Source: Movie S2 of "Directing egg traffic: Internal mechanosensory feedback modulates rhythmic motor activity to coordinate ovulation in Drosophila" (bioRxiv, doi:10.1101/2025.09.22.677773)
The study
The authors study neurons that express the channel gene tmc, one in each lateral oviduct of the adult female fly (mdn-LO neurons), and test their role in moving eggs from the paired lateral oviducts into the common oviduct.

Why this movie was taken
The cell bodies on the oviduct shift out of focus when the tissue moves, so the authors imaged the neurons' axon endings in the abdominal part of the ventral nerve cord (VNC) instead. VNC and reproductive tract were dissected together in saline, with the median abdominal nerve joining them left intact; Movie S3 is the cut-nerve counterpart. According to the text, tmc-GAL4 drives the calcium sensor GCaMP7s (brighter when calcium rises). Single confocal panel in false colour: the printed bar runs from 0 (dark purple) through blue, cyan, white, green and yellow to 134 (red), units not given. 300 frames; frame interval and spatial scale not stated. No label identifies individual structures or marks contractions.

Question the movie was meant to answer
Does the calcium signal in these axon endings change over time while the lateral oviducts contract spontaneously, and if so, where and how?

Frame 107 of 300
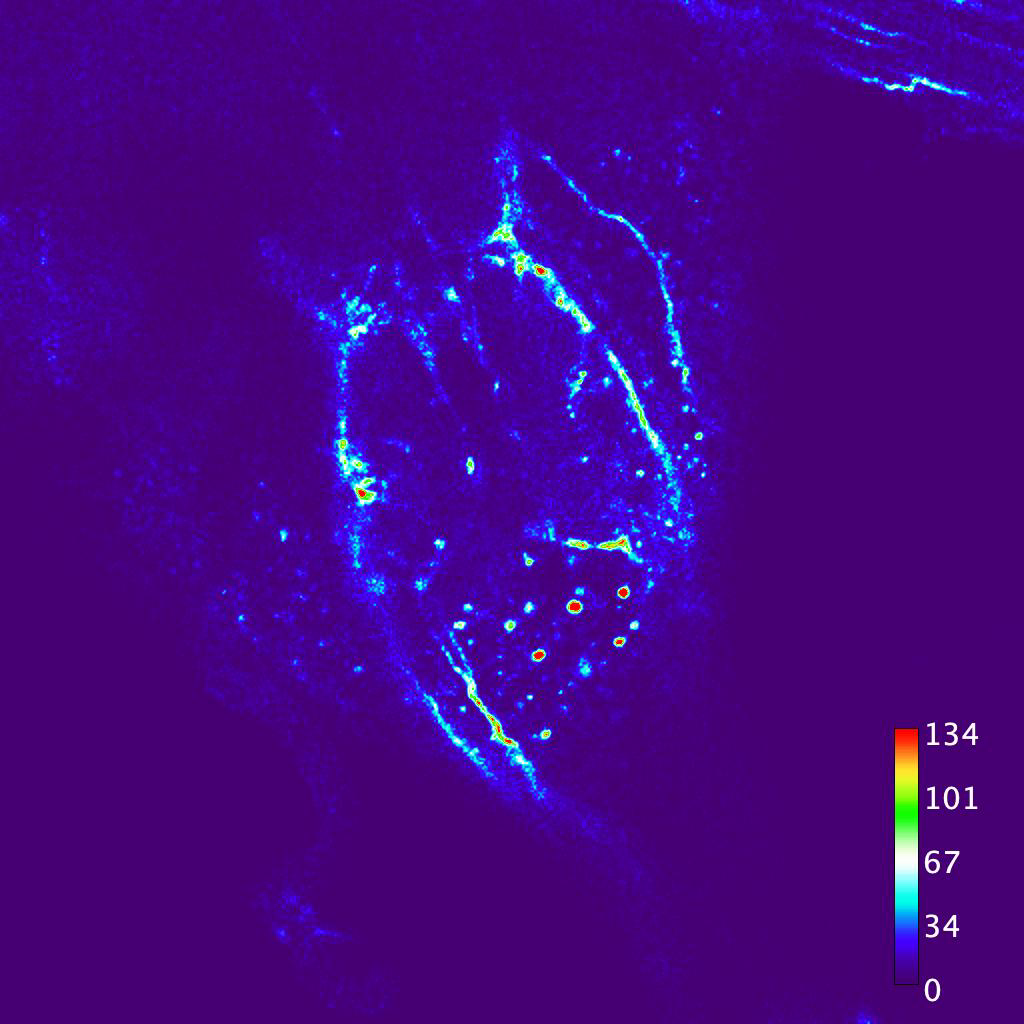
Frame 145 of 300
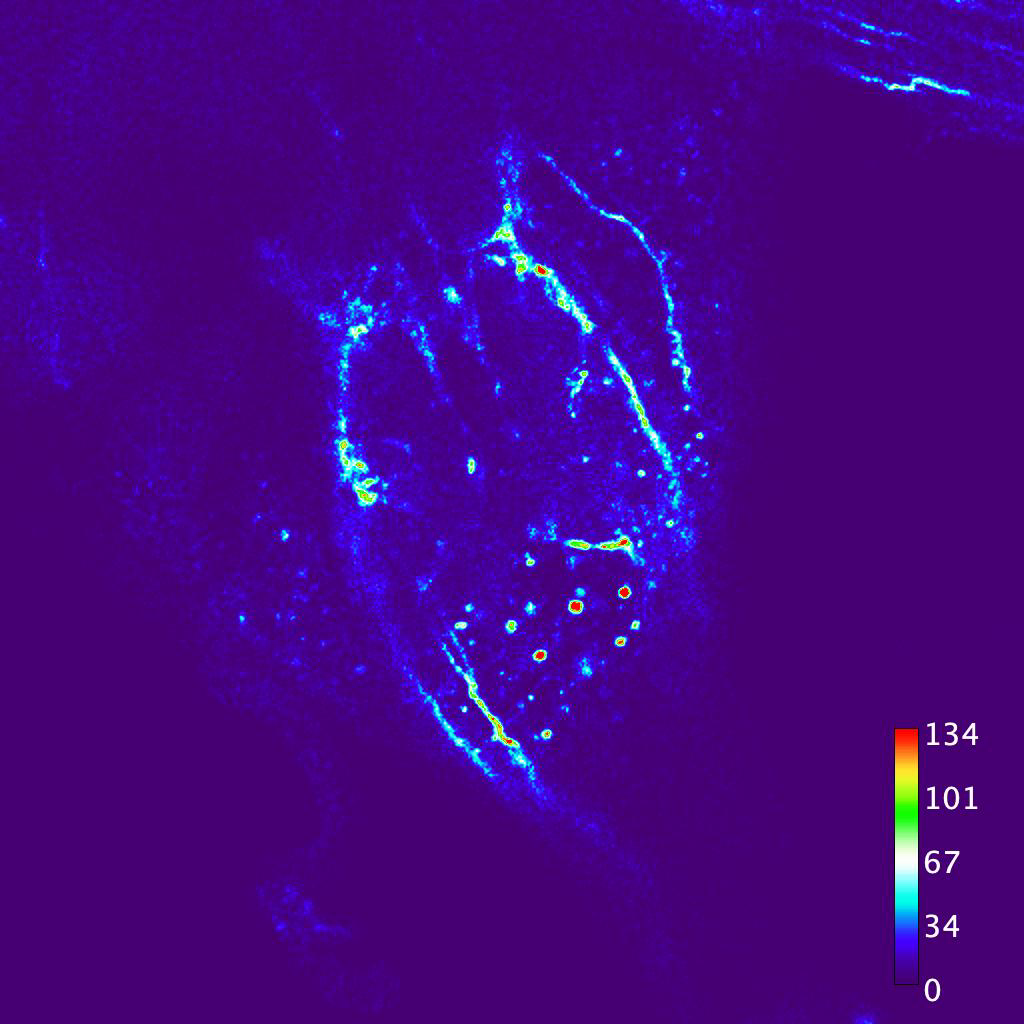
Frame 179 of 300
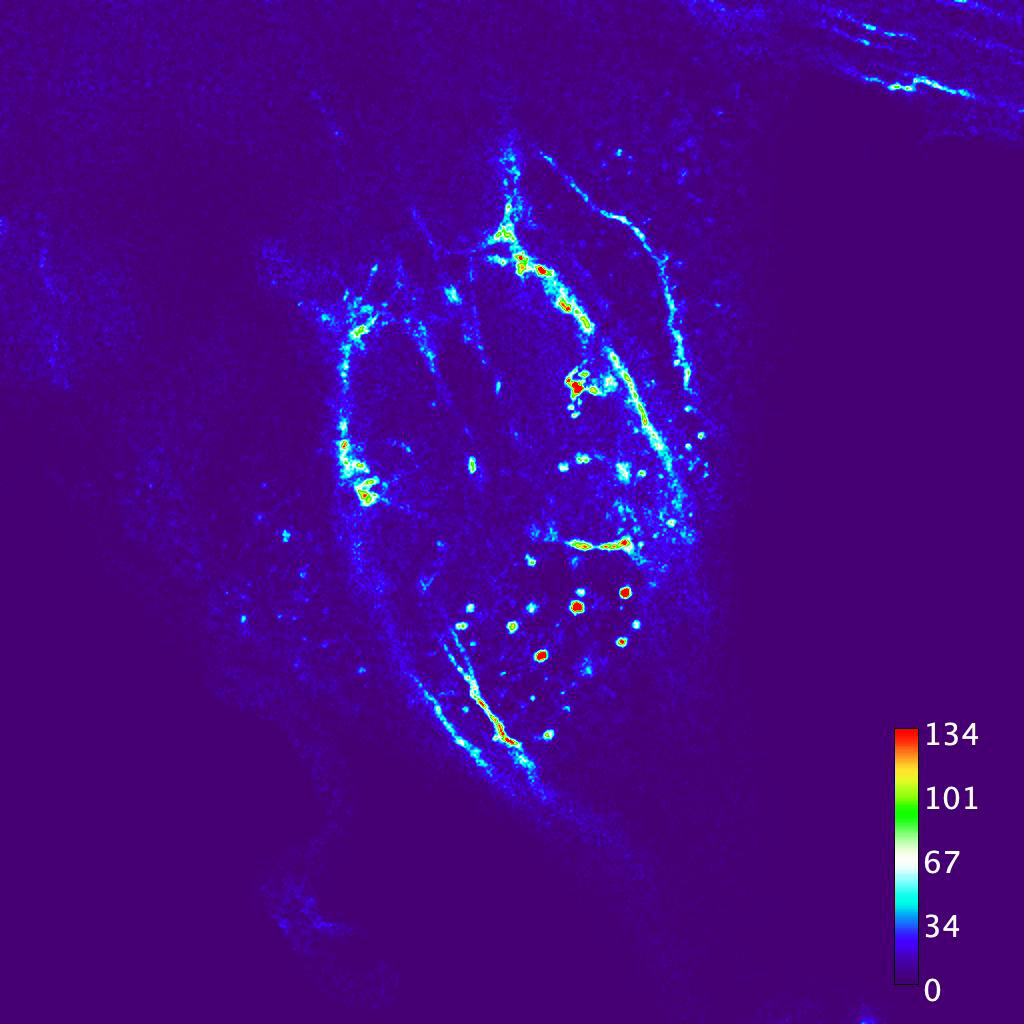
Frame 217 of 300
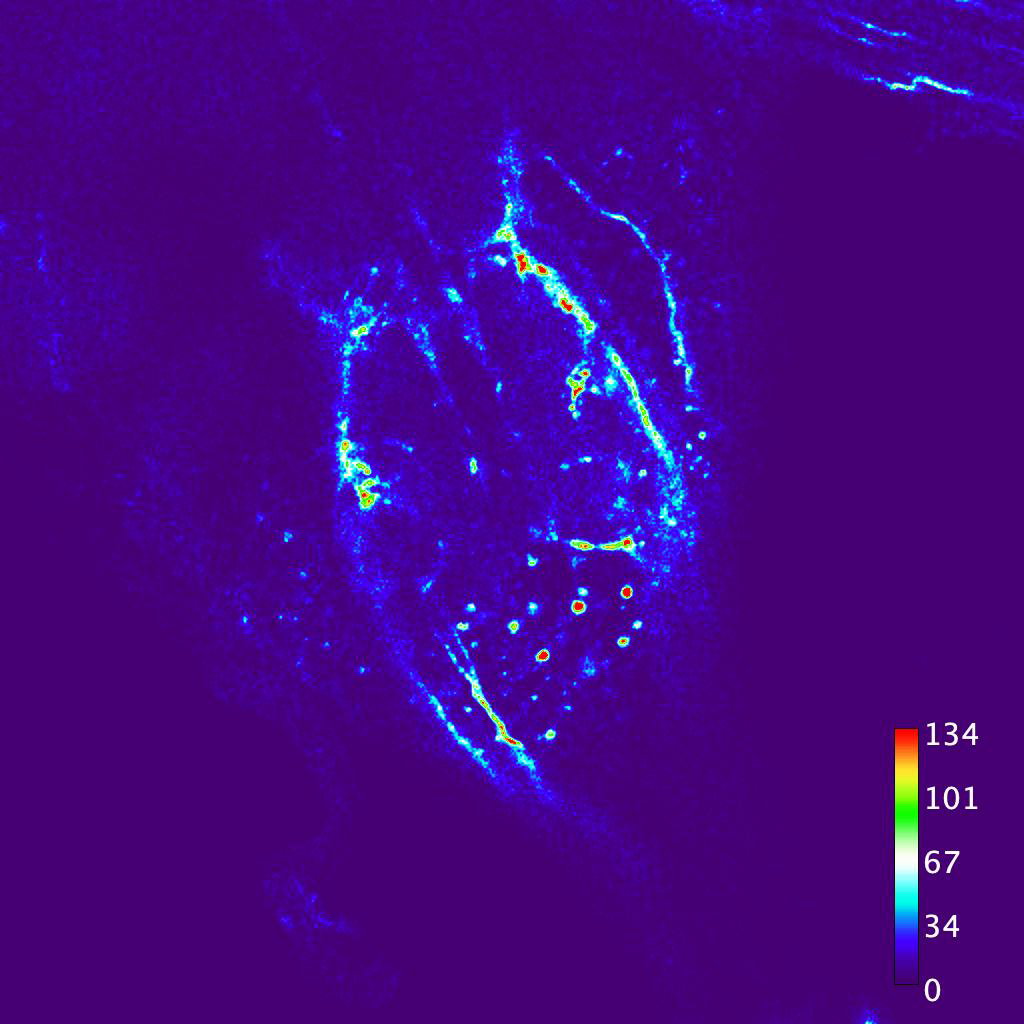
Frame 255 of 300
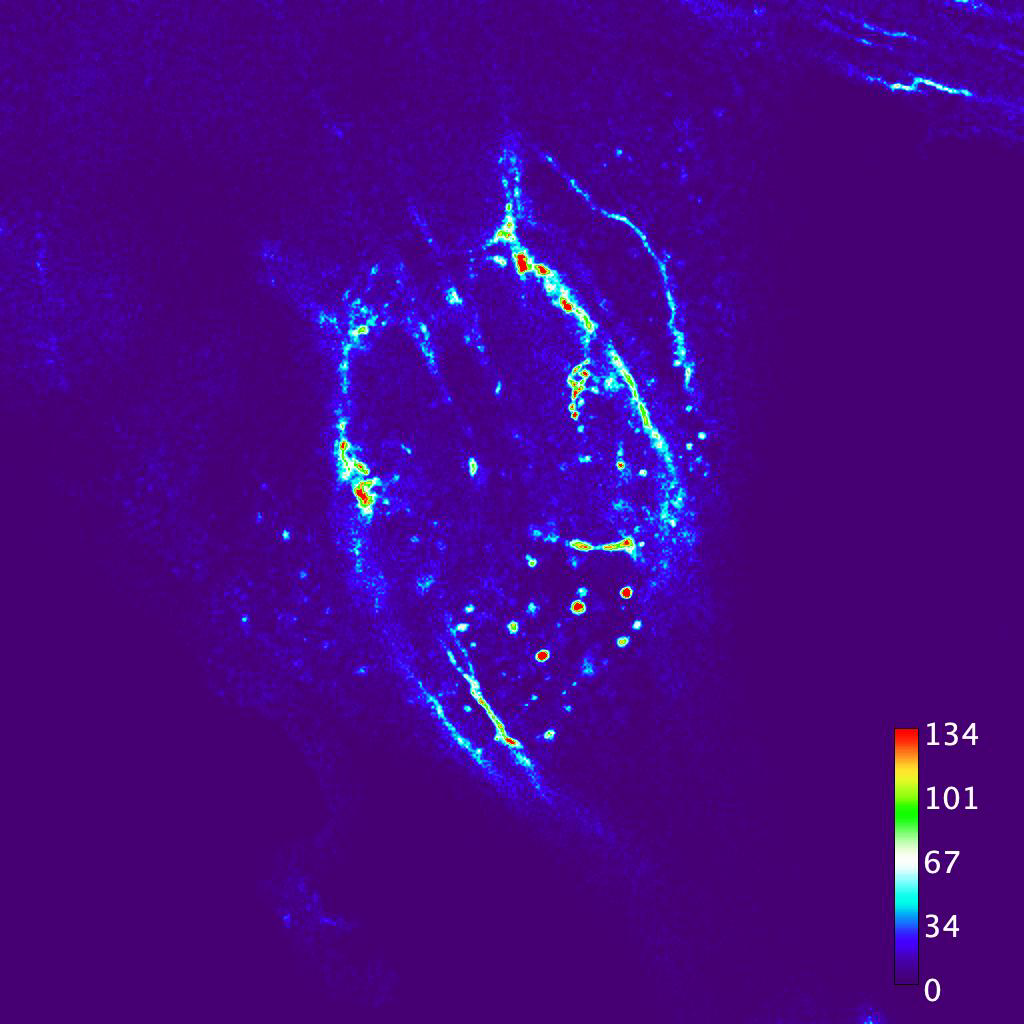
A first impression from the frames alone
Two activity patterns strictly alternate on one flank. This combines events recorded in the notes. The rises near 107, 188 and 255 involve the lowest varicosities, tract and branch points (A). Those near 156 and 224 mainly light the midline-directed string and are brief (B). The order is A-B-A-B-A, with A spaced about 81 and 67 frames apart and B about 68. Inference: two neurons with similar slow cycles may be interleaved on one flank, for example afferents from two ducts contracting in turn, or a duct afferent and a central cell. Only one of the ten possible orders of three A and two B alternates strictly, so chance remains plausible. The 188 event is much smaller and shorter than the other A events, so its class is the weakest link.

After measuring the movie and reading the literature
Three branch patterns, not two strictly alternating ones
On one side of one fly's nerve cord, the five calcium events that the paper plots as a single left axon light three different sets of fine branches, so the proposed strict alternation between two patterns is not supported, although one pattern does return almost unchanged.

What could not be tested comes first: no single cell is labelled, no muscle is visible, and there are only five clear events on one flank of one fly. Which neurons are involved, and what drives them, is therefore open.

All five events are real. Those at 156 and 224 are the same pattern twice: a brief flash along the beaded string, matching at 0.89-0.92 with no displacement. The first reader was right about this pattern, and right that 107 and 255 decay more slowly.

The other class does not hold together. Events 107 and 255 light different varicosities and fine branches (r -0.20 in the string region, although each map is repeatable within itself). Shifting the maps by up to 20 pixels does not make them agree. In frames held out from the fit, two patterns leave part of the signal unexplained and three are enough (0.83 against 0.91). Event 107 is poorly predicted by the others.

Event 188 cuts both ways. Its fine branches resemble 255, as the reader supposed, but its decay is brief and its varicosities differ. The order is thus P-Q-R-Q-R, with 188 as an uncertain R. The last four events do alternate, which chance gives in two of six orders. That is not evidence for strict alternation of two neurons.

Several overlapping tmc-GAL4 processes would explain this most simply, since the driver labels many fibres in the cord. This is inference. One axon with varying branch recruitment remains a serious rival, because the varicosity and tract areas rise in all five events and some spots are shared. Focus drift exists but does not displace the recurring pattern.

The paper already plots all five peaks, sharp and broad, as one 'left axon' trace in Fig. 4C''. I found no mention of different branches in the passages read. In the cut-nerve movie two smaller events remain on one flank, visible as bumps in Fig. 4D''; at least those two did not need the oviduct.

The nearest study I opened recorded single uterine sensory axons in the abdominal nerve (PMC10244180), so several separate afferent signals per side are not new in kind. What is left is a caution about this figure: in this recording, the trace of one 'axon' combines three branch patterns. Sparse labelling with both oviducts in view would decide whether they are different cells.

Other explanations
1. Two neurons in strict alternation (about 5-10%). For: slow/brief split in 4 of 5 events; 188 resembles 255 in the fine branches. Against: 107 and 255 differ, two patterns fit worse than three; the tentative 66 event, if real, would give A-A.

2. One axon with variable branch recruitment or spread (about 20-25%). For: shared trunk rises in all 5 events; two spots shared between patterns. Against: Q returns nearly unchanged, and P's branch is silent at 255 though still visible. Not excluded.

3. Focus or sideways movement (about 5%). For: static structures decorrelate to 0.87-0.91 in two areas late in the movie. Against: Q recurs at zero displacement across the largest step; displacement does not rescue 107 vs 255; the 107 spot keeps a steady value to frame 300.

What drives the events is untested: oviduct afferents, central tmc cells or cut nerve stumps. No muscle is visible. Two smaller events remain in S3 after the nerve cut, so at least those two do not need oviduct input.

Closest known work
Nearest opened: PMC10244180 (passages). Same: calcium events in reproductive-tract sensory axons, several on each side. Differs: uterine PU neurons, axons segmented singly in the abdominal nerve trunk and filmed with egg movement; no terminal branch patterns in the passages read. Left as new here: three branch patterns inside one outlined 'left axon' region, in one movie.

Source preprint 10.1101/2025.09.22.677773 (passages and figures): plots the same five peaks, does not separate them.
PMC3396843 (passages): two ppk neurons per lateral oviduct; anatomy only in what I read.
PMC1526757 (passages): isolated tract organs contract rhythmically, mostly independently; muscle only.
PMC8979587 (search summary only): branch-specific calcium failure in mouse dendrites; precedent for the one-cell rival.

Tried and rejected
- Strict two-pattern alternation: rejected on 107 vs 255 and on rank.
- 188 as weak B, giving events about 34 frames apart: supported by decay, rejected by branches (mask r 0.12-0.15, B coefficient 0.04 with null sd 0.02).
- 188 as a pure weak 255: supported in branches, contradicted in varicosities and decay.
- Displacement as the cause of the differences: searched over 20 px each way, no rescue.
- Onset order between branches: spots reach half-peak within 1-2 frames, too coarse.
- Events at 44 and 66: tentative only.

